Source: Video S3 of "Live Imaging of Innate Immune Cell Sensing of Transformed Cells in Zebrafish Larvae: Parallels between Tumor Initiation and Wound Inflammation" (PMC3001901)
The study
The authors express oncogenic human HRas (V12RAS) in skin cells of living, anaesthetised zebrafish larvae and film how innate immune cells behave around these cells, with skin wounds for comparison.

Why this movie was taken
It compares flank (trunk) skin in three conditions, side by side, in larvae given as 4 days old (the methods give 5 days for laser wounding). Red: LysC:DsRed leukocytes, largely neutrophils. A: control; green is eGFP in otherwise normal mucus-secreting cells (kita:GalTA4, UAS:eGFP). B: laser wound in a larva without V12RAS cells, filmed from 7 h after wounding; only the red channel is labelled, and the yellow line marks the wound in the first frame. C: green is membrane-located V12RASeGFP in mucus-secreting cells. Confocal imaging. Scale bars 48 µm. The caption says 80 min for B, but the printed clocks run from 0 to about 76 min in A and 57 min in B and C, so panels are not matched in time.

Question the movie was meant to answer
How many leukocytes are in the skin in each condition, what paths do they take, and how do they move relative to the green cells or the wound?

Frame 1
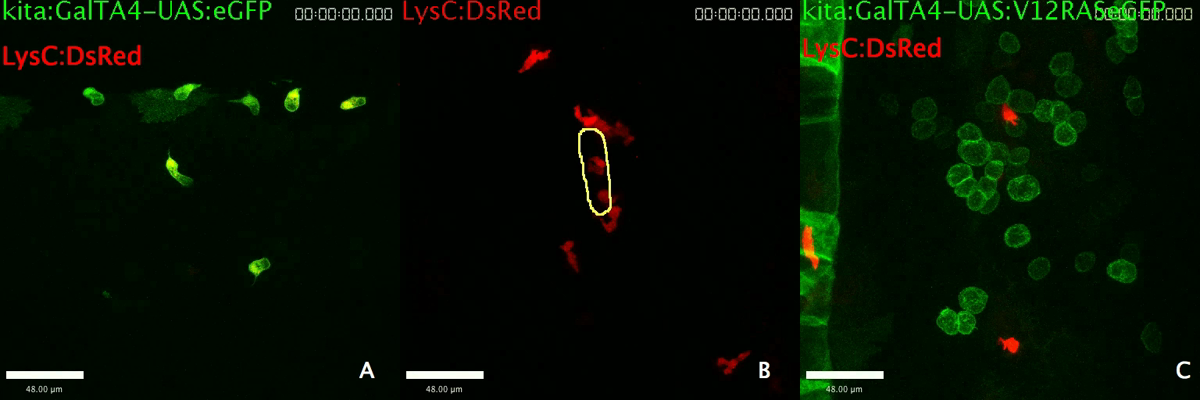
The larval flank is covered by a thin epidermis, with mucus-secreting cells among its keratinocytes, and innate leukocytes move through and beneath it. From other work, damaged larval epithelium releases signals such as hydrogen peroxide that draw neutrophils within minutes to hours, and many later leave. The experiment asks whether V12RAS cells, without a deliberate wound, also attract leukocytes, and whether these crawl to them directly or wander.

In the control, scattered eGFP cells, several tapered, sit in skin with no clearly separate LysC:DsRed leukocyte, the low baseline expected of undisturbed tissue. Seven hours after laser injury, leukocytes are concentrated at the wound: several overlap at one end, two lie within the outline, and another touches the opposite margin. Others remain farther off, so recruitment or dispersal may still be under way.

In the V12RAS larva, many rounded cells carry the membrane-located oncoprotein as rings, some in tight groups that could reflect proliferation or clustering. Three leukocytes are present: one close to the V12RAS cells, one below a small cluster, and one over large, box-like labelled cells at the edge, probably deeper tissue. Their irregular outlines suggest motile cells, but a single frame cannot show attraction, direction or contact in depth.

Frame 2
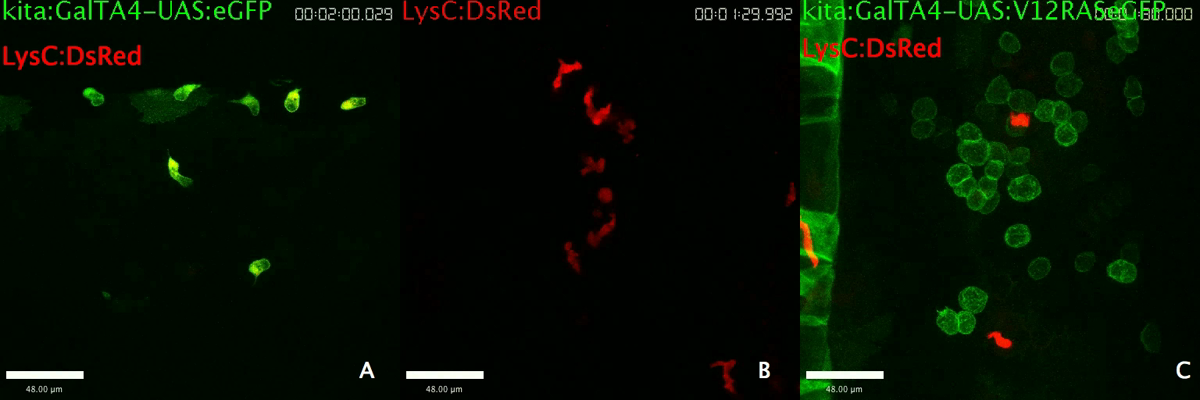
Leukocytes at the wound are crawling actively, and they do not all move alike. The one farthest up the flank advances about 20 µm toward the wound in 90 s, roughly 14 µm/min, a speed typical of neutrophils in other zebrafish work. At least this cell is still approaching 7 h after injury, though one step cannot prove chemotaxis. The overlapping group at the near end of the wound resolves into a bent, armed cell and a dimmer, lobed one. Within the former outline, one cell extends projections while its neighbour stays round and nearly still, so some cells probably pause or probe there. Another leukocyte appears at the field's far edge.

In the V12RAS larva, the upper leukocyte shifts several micrometres and becomes compact beside rounded V12RAS cells, while the lower one elongates and edges toward the small cluster. Most labelled cells stay put, so these shifts reflect leukocyte motility; attraction remains unproven. Control skin is unchanged, with no distinct leukocyte.

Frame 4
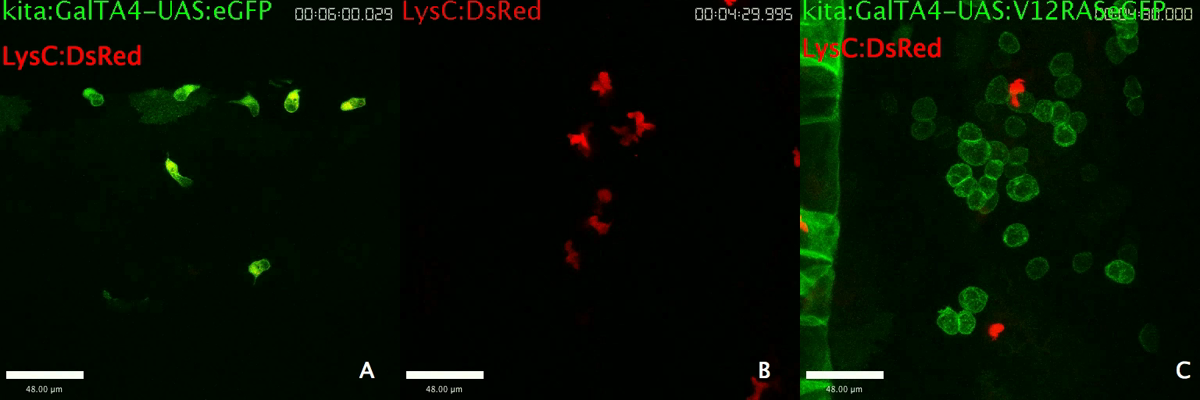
Wound leukocytes keep crawling and reshaping, but they now spread around the near end of the wound instead of converging. The bent cell described earlier was probably two overlapping leukocytes, because separate bright cells appear on either side within 90 s. Their paths cross too closely for certain tracking, but the plausible steps of 15–30 µm mean fast crawling and turning, so this looks like local patrol more than one-way chemotaxis. The dimmer, armed cell that lay inside the outline creeps about 10 µm toward this group in the first 90 s and is no longer separate by the end; it may lie under a brighter neighbour or have changed depth. The round cell stays put within the former outline, and the cell at the outline's opposite margin only remodels its projections, so fast and paused leukocytes coexist.

In the V12RAS larva, the upper leukocyte moves about 17 µm in 3 min among rounded V12RAS cells, overlapping at least one, while the lower one rounds up and pauses near the small cluster without touching it. The leukocyte over the deeper tissue is leaving the field. Control skin still has no distinct leukocyte.

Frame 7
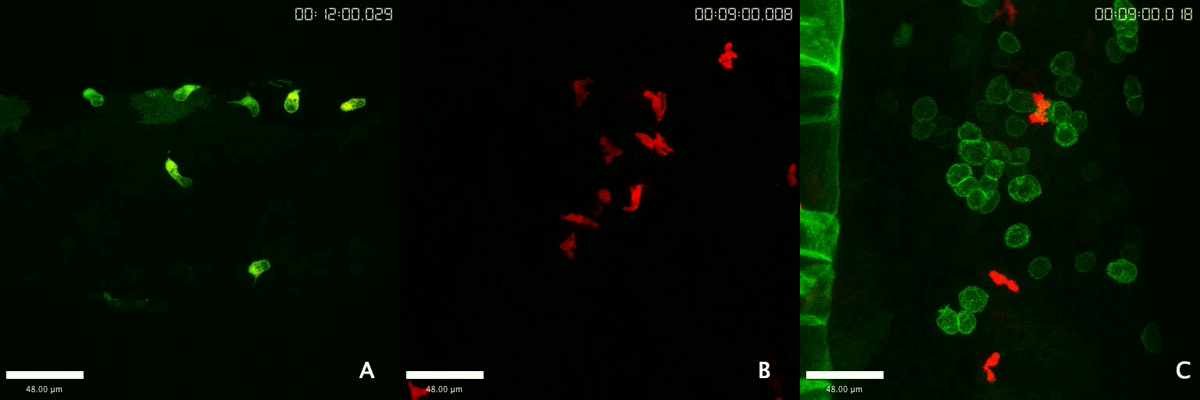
Wound leukocytes keep patrolling, and some pass one another without settling. The clearest track is a bright cell that crawls from the near end of the wound across the round, paused leukocyte and out beside it, covering about 30 µm in its fastest 90 s. The round cell does not move, so overlap here need not mean engagement. Its neighbour stretches and creeps slowly. The dim cell lost earlier was probably hidden, since a similar one reappears nearby. A newcomer enters from farther up the flank, so traffic toward the wound area continues.

In the V12RAS larva, the upper leukocyte shifts to another part of the rounded V12RAS group and overlaps it, while the lower one leaves the small cluster by about 20 µm. Another leukocyte brightens between V12RAS cells without crossing from an edge, so it probably rose from deeper tissue; a faint one appears at the margin. Visits are thus both lingering and brief. Control skin remains without distinct leukocytes.

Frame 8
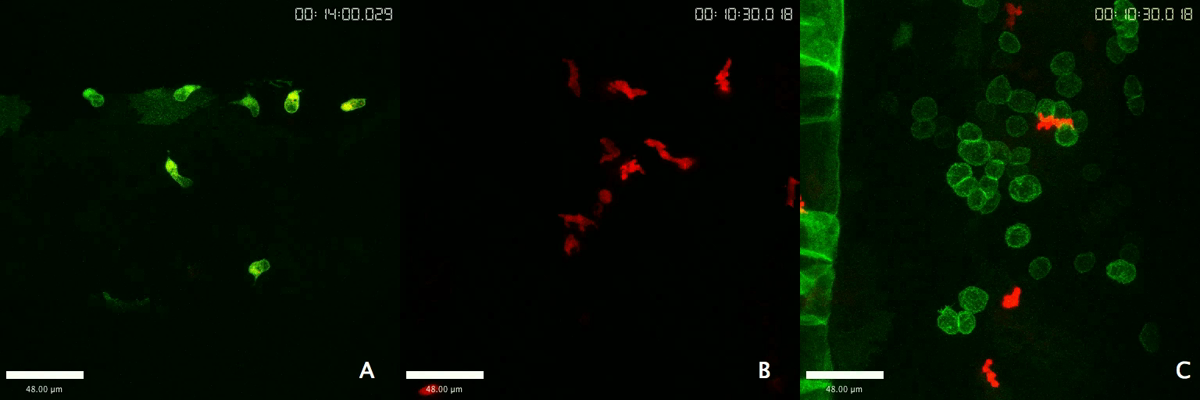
Wound leukocytes are turning and changing shape instead of settling, which fits local patrol with some continued inward traffic. The newcomer from farther up the flank advances about 14 µm toward the wound area in 90 s. Meanwhile the bright cell that crossed the round, paused leukocyte probably reverses, ending about 19 µm back toward the near end of the wound, beside a dim cell that hardly moves. A neighbour stretches to about 40 µm, with a narrow waist and a bulbous end. This is probably a neutrophil extending its front before its rear retracts, though two touching cells are possible. The round cell stays put.

In the V12RAS larva, the upper leukocyte shifts about 12 µm and stretches across adjoining rounded V12RAS cells, so its visit to this group continues. The recently emerged one rounds up and moves about 12 µm past the small cluster without touching it. The one that left that cluster stays nearby. Control skin is unchanged.

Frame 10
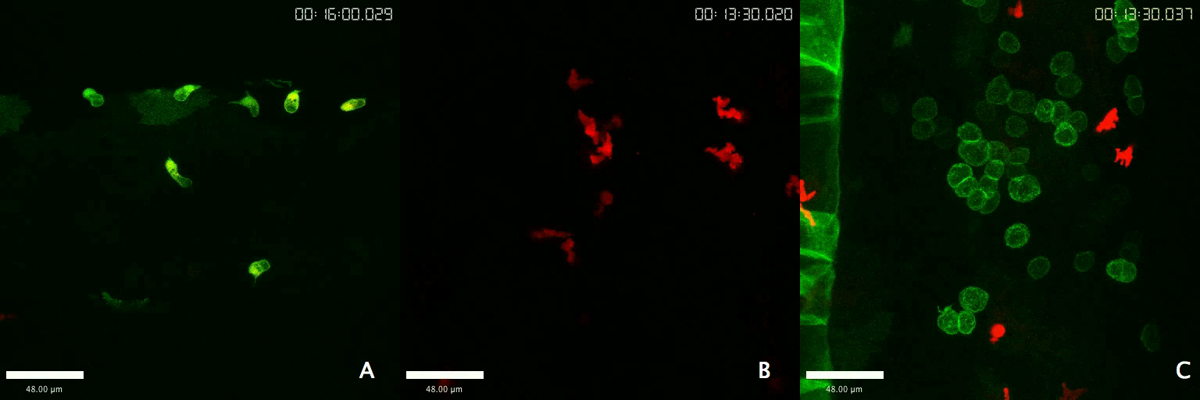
Leukocytes in the V12RAS larva stay briefly and then move on, as surveying cells would. The upper leukocyte shifts across the rounded V12RAS group, overlaps one cell at its margin, then leaves. Ninety seconds later two separate leukocytes lie beyond the group, so either two had been overlapping or one rose from deeper tissue; a division is unlikely. The V12RAS cells they left remain whole, with no visible engulfment. The leukocyte near the small cluster moves about 20 µm and rounds up within about 10 µm of it. Others leave or enter at the margins, including over the deeper tissue, so traffic continues.

At the wound, leukocytes regroup within 3 min: two or three crowd the near end, while the stretched cell has contracted with its body about 35 µm farther out, roughly 20 µm beyond where its bulbous end had been. The newcomer from up the flank has shifted about 20 µm alongside it. The count is unchanged, so the stretched shape was probably a single neutrophil that followed its bulbous front and retracted its rear. The round cell remains still as its neighbour elongates away.

In the control, a faint LysC:DsRed signal appears at the margin, possibly a first passing leukocyte.

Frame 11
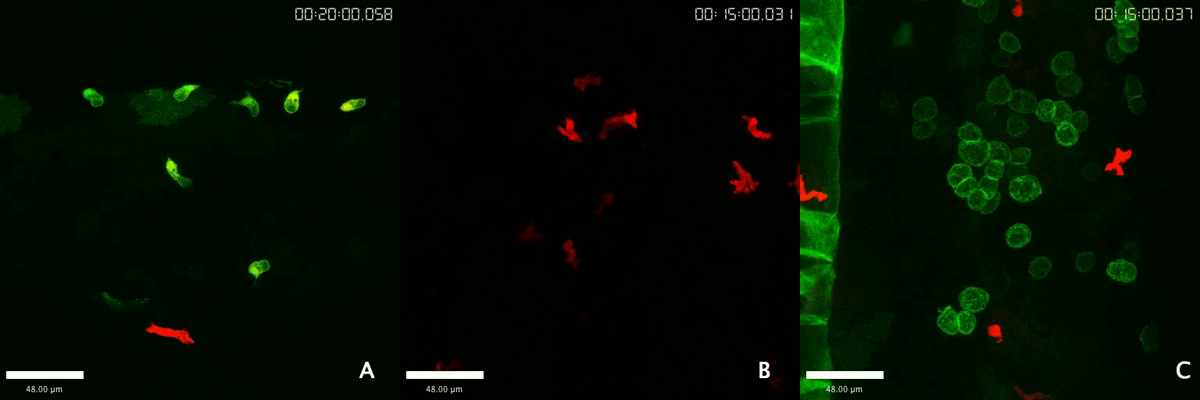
A leukocyte now crosses the control skin, so undisturbed flank is patrolled too, only sparsely. It is about 32 µm long and stretched along its likely path. If it is the cell seen faintly at the margin 4 min earlier, it covered roughly 100 µm, at least 25 µm/min, which is quick for a neutrophil; a second cell rising from deeper tissue is possible. It touches no eGFP cell.

In the wounded larva, the crowded leukocytes separate within 90 s. One stretches out with a broad, bright front and thin, dim trailing body, as expected of a polarised crawling neutrophil. The outer pair each shift about 20 µm farther from this group, so gathering there was transient. The round cell stays put but dims, perhaps through a change in depth.

In the V12RAS larva, the two leukocytes beyond the group now appear as one branched shape, probably overlapping cells, although one may have left the plane. The leukocyte near the small cluster pauses without touching it, and the V12RAS cells stay intact.

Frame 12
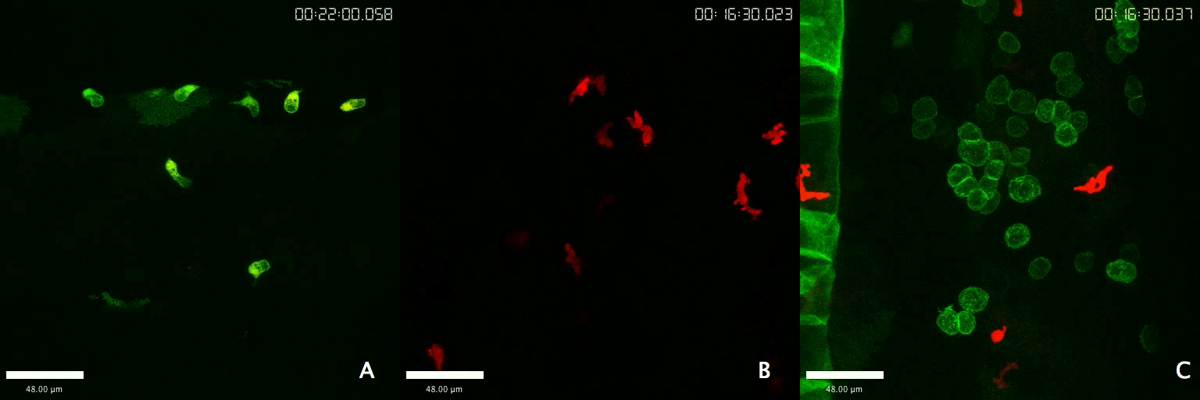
Undisturbed skin holds a passing leukocyte only briefly: the control cell is gone 2 min later, having crawled out of view or dropped below the imaged depth, while the eGFP cells stay put.

In the V12RAS larva, the branched leukocyte turns back. It shifts about 20 µm toward the rounded V12RAS group it had left and stretches to about 30 µm, with its leading tip still some 20 µm short. A small gap in its body could be a loop between two overlapping cells or between protrusions. Returning suggests local searching, or perhaps a short-range cue, but one step cannot separate these. Near the small cluster, the compact leukocyte barely moves, yet its thin projection switches sides, so it is paused but active. A faint leukocyte moves farther in from the margin.

At the wound, a bright and a dim cell now lie where the polarised cell was, so that cell's trailing body was probably a second leukocyte. Another bright leukocyte probably crawled about 25 µm to join a dim one, while a further cell enters at the margin. The round cell stays, now very dim.

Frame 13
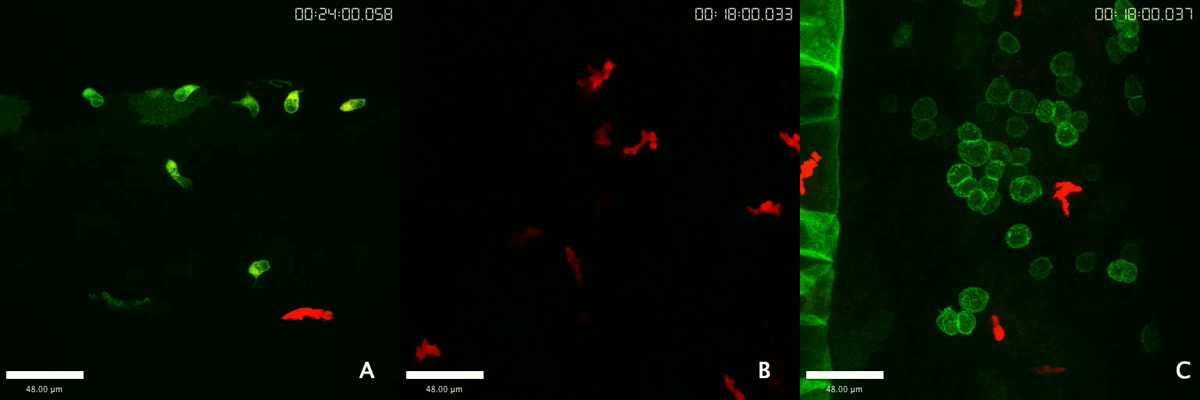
The leukocyte that turned back keeps approaching the V12RAS group. It shifts about 19 µm in 90 s, and the nearest rounded V12RAS cell is now only about 7 µm away. Two steps in the same direction favour a short-range cue somewhat more than random turning, but do not establish one. It is also branching into several arms, as a neutrophil does when competing protrusions test new directions, although two overlapping cells remain possible. Near the small cluster, the paused leukocyte's body barely moves, while its projection switches sides again and grows into a thick arm. It may be preparing to move, but still touches no V12RAS cell.

In the control, a leukocyte about 32 µm long reappears, either the earlier cell back in the imaged depth or a second one. Baseline patrol is therefore less fleeting than my last note implied.

At the wound, two outer leukocytes move about 10–15 µm, one reaching the field's edge, and another appears at a different margin. The bright cell stretches away from its dim neighbour, so traffic and brief encounters continue.

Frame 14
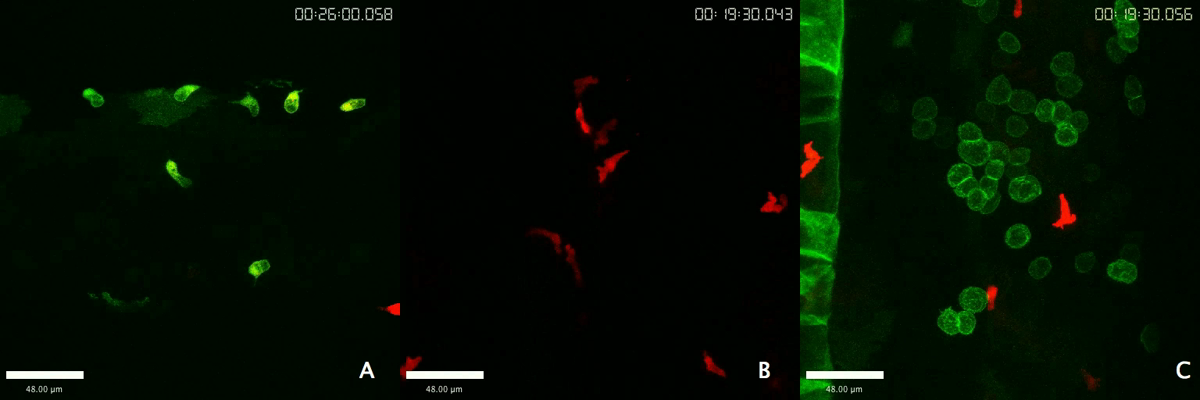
The V12RAS larva's leukocytes swap roles: one drops its approach while the other makes contact. The upper leukocyte retracts its several arms into a compact wedge with one remaining arm, and its body shifts about 13 µm along the group instead of closing the gap, which widens to about 10 µm. That weakens the short-range cue I had leaned toward. The paused leukocyte near the small cluster instead crawls about 20 µm in 90 s and now abuts its nearest V12RAS cell, its first apparent touch there. That V12RAS cell stays whole, so this may be inspection; contact in depth is unproven.

In the control, the leukocyte runs about 50 µm or more in 2 min to the edge, heading away from the nearest eGFP cell and trailing a thin tail. At 25 µm/min or faster, it supports the earlier speed estimate and looks like rapid transit.

At the wound, a bright cell moves about 25 µm beneath its dim neighbour, and two dim cells farther along now form a touching chain. At the margins, one cell is leaving while another moves inward, so exchange continues.

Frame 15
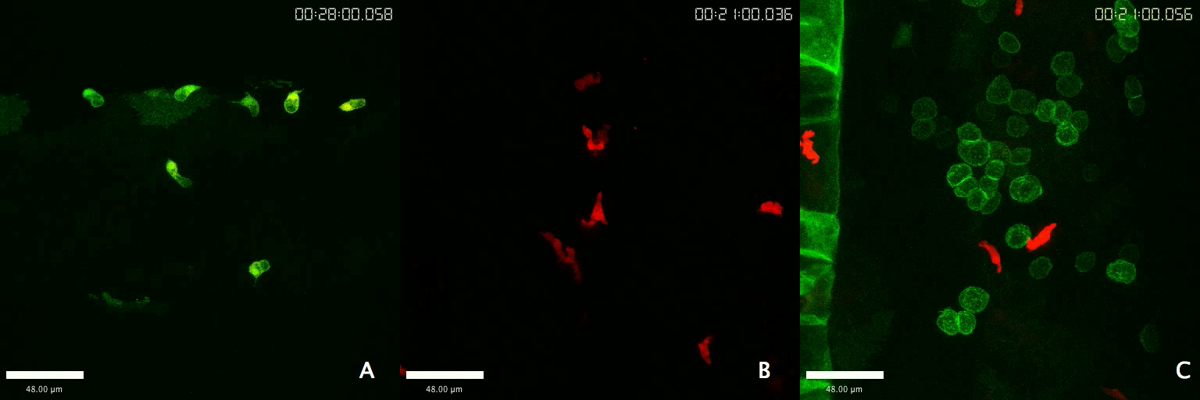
The two V12RAS-larva leukocytes now converge on the same isolated, rounded V12RAS cell. The upper one shifts about 20 µm in 90 s, stretches, and presses its blunt end against that cell, with signal overlap at the contact. The lower one drops its contact at the small cluster and crawls about 25 µm to within roughly 10 µm of the same cell. Its touch was therefore brief, and the V12RAS cell it left looks unharmed, which fits inspection better than engulfment. Two cells closing on one target could mean a local cue from it, or from each other, but chance is not excluded. A faint third leukocyte moves to the margin and is leaving.

At the wound, the bright cell runs about 30 µm along the line of leukocytes toward the chained pair, while another bright cell moves about 16 µm and probably overlaps its dim neighbour. Encounters remain short.

In the control, the transiting leukocyte has gone, leaving no distinct one.

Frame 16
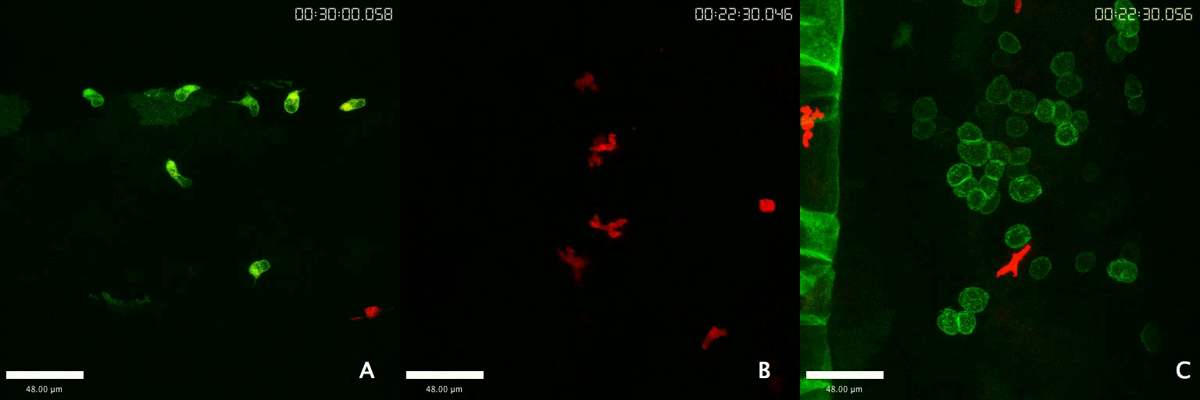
The two leukocytes that converged beside the isolated V12RAS cell now appear as one forked shape about 27 µm long. Its tip lies at or just below that cell and its two arms point away, as if backing off. The fork is hardly larger than the upper leukocyte was alone, so the pair may be stacked, or one may have left the imaged depth. The V12RAS cell keeps its round outline, so there is still no sign of engulfment. Coming together and leaving together could also mean that leukocytes respond to each other. The leukocyte over deeper tissue shifts about 14 µm and becomes lobed.

In the control, a leukocyte with a thin tail reappears near the edge, touching no eGFP cell. It may be the earlier cell returning, so baseline visits are sparse but repeated.

At the wound, leukocytes move less, mostly 5–12 µm, and remodel: one branches, the chained pair shortens, and an outlying cell rounds up. None disperses.

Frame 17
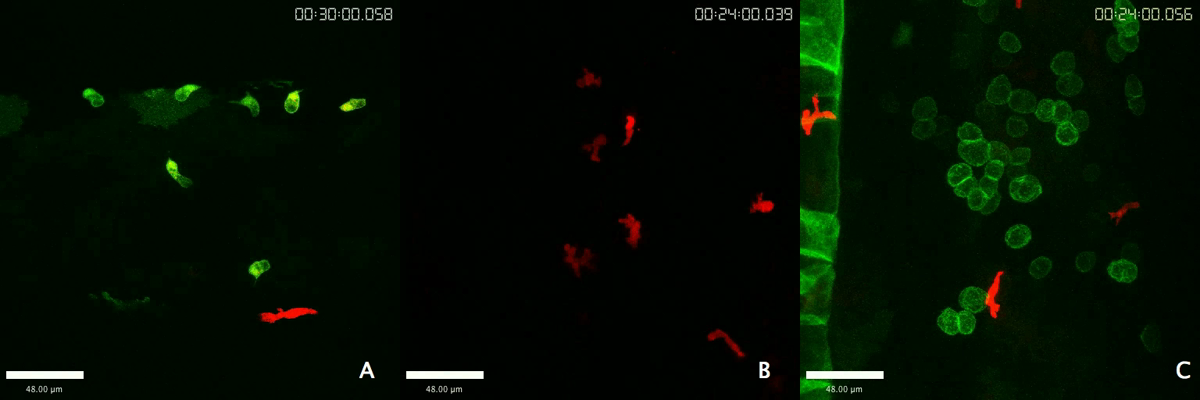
The leukocyte beside the isolated V12RAS cell completes its withdrawal and crawls back to the small cluster. It moves about 24 µm in 90 s and is now stretched to about 30 µm, with its flank against one V12RAS cell and a small signal overlap at the contact. This is probably the cell touched and dropped minutes ago, so leukocytes revisit targets; both V12RAS cells stay whole, which again fits inspection. Only one leukocyte is distinct, so the second is still hidden or has left the imaged depth. A dim leukocyte appears well inside the margin, too far away to be that partner at plausible speeds, so it probably rose from below.

At the wound, the "branched" cell I described was probably two overlapping leukocytes, since a bright and a dim one now lie about 20 µm apart. The chained pair opens into two lobes that are still joined by dimmer signal, so those cells remain in apparent contact, as an outlying cell stretches.

In the control, the returning leukocyte runs about 50 µm inward and elongates without touching an eGFP cell. The printed clock has not advanced, so its speed is unknown.

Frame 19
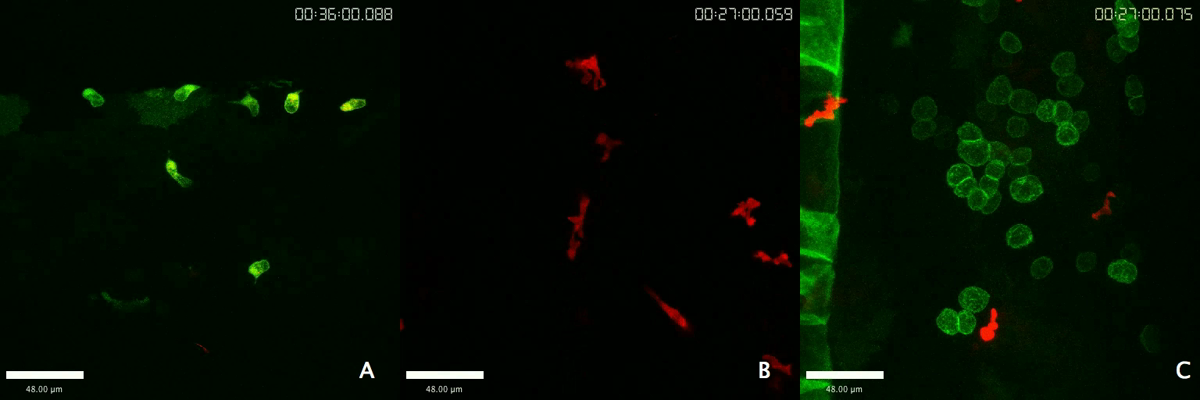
The leukocyte beside the small V12RAS cluster slides about 16 µm along it, then slows and compacts with a single rounded knob. Its clear overlap with the V12RAS cell is gone within 90 s, but it lingers within a few micrometres, so it seems to release contact without leaving. The V12RAS cells stay whole. At about 20 µm long, it looks like one cell, so its former partner probably dropped below the imaged depth. The dim leukocyte that emerged earlier creeps about 14 µm inward in 3 min, still far from the main group.

At the wound, a bright leukocyte crawls about 45 µm in 3 min and overlaps a dim, stationary one. Another elongates to about 37 µm, then probably darts about 50 µm away in 90 s, trailing a thin tail, while a new cell moves in from the edge. Gathering and dispersal therefore run together.

In the control, the leukocyte forks as if testing directions, then disappears, leaving only a faint wisp, so it probably went deeper.

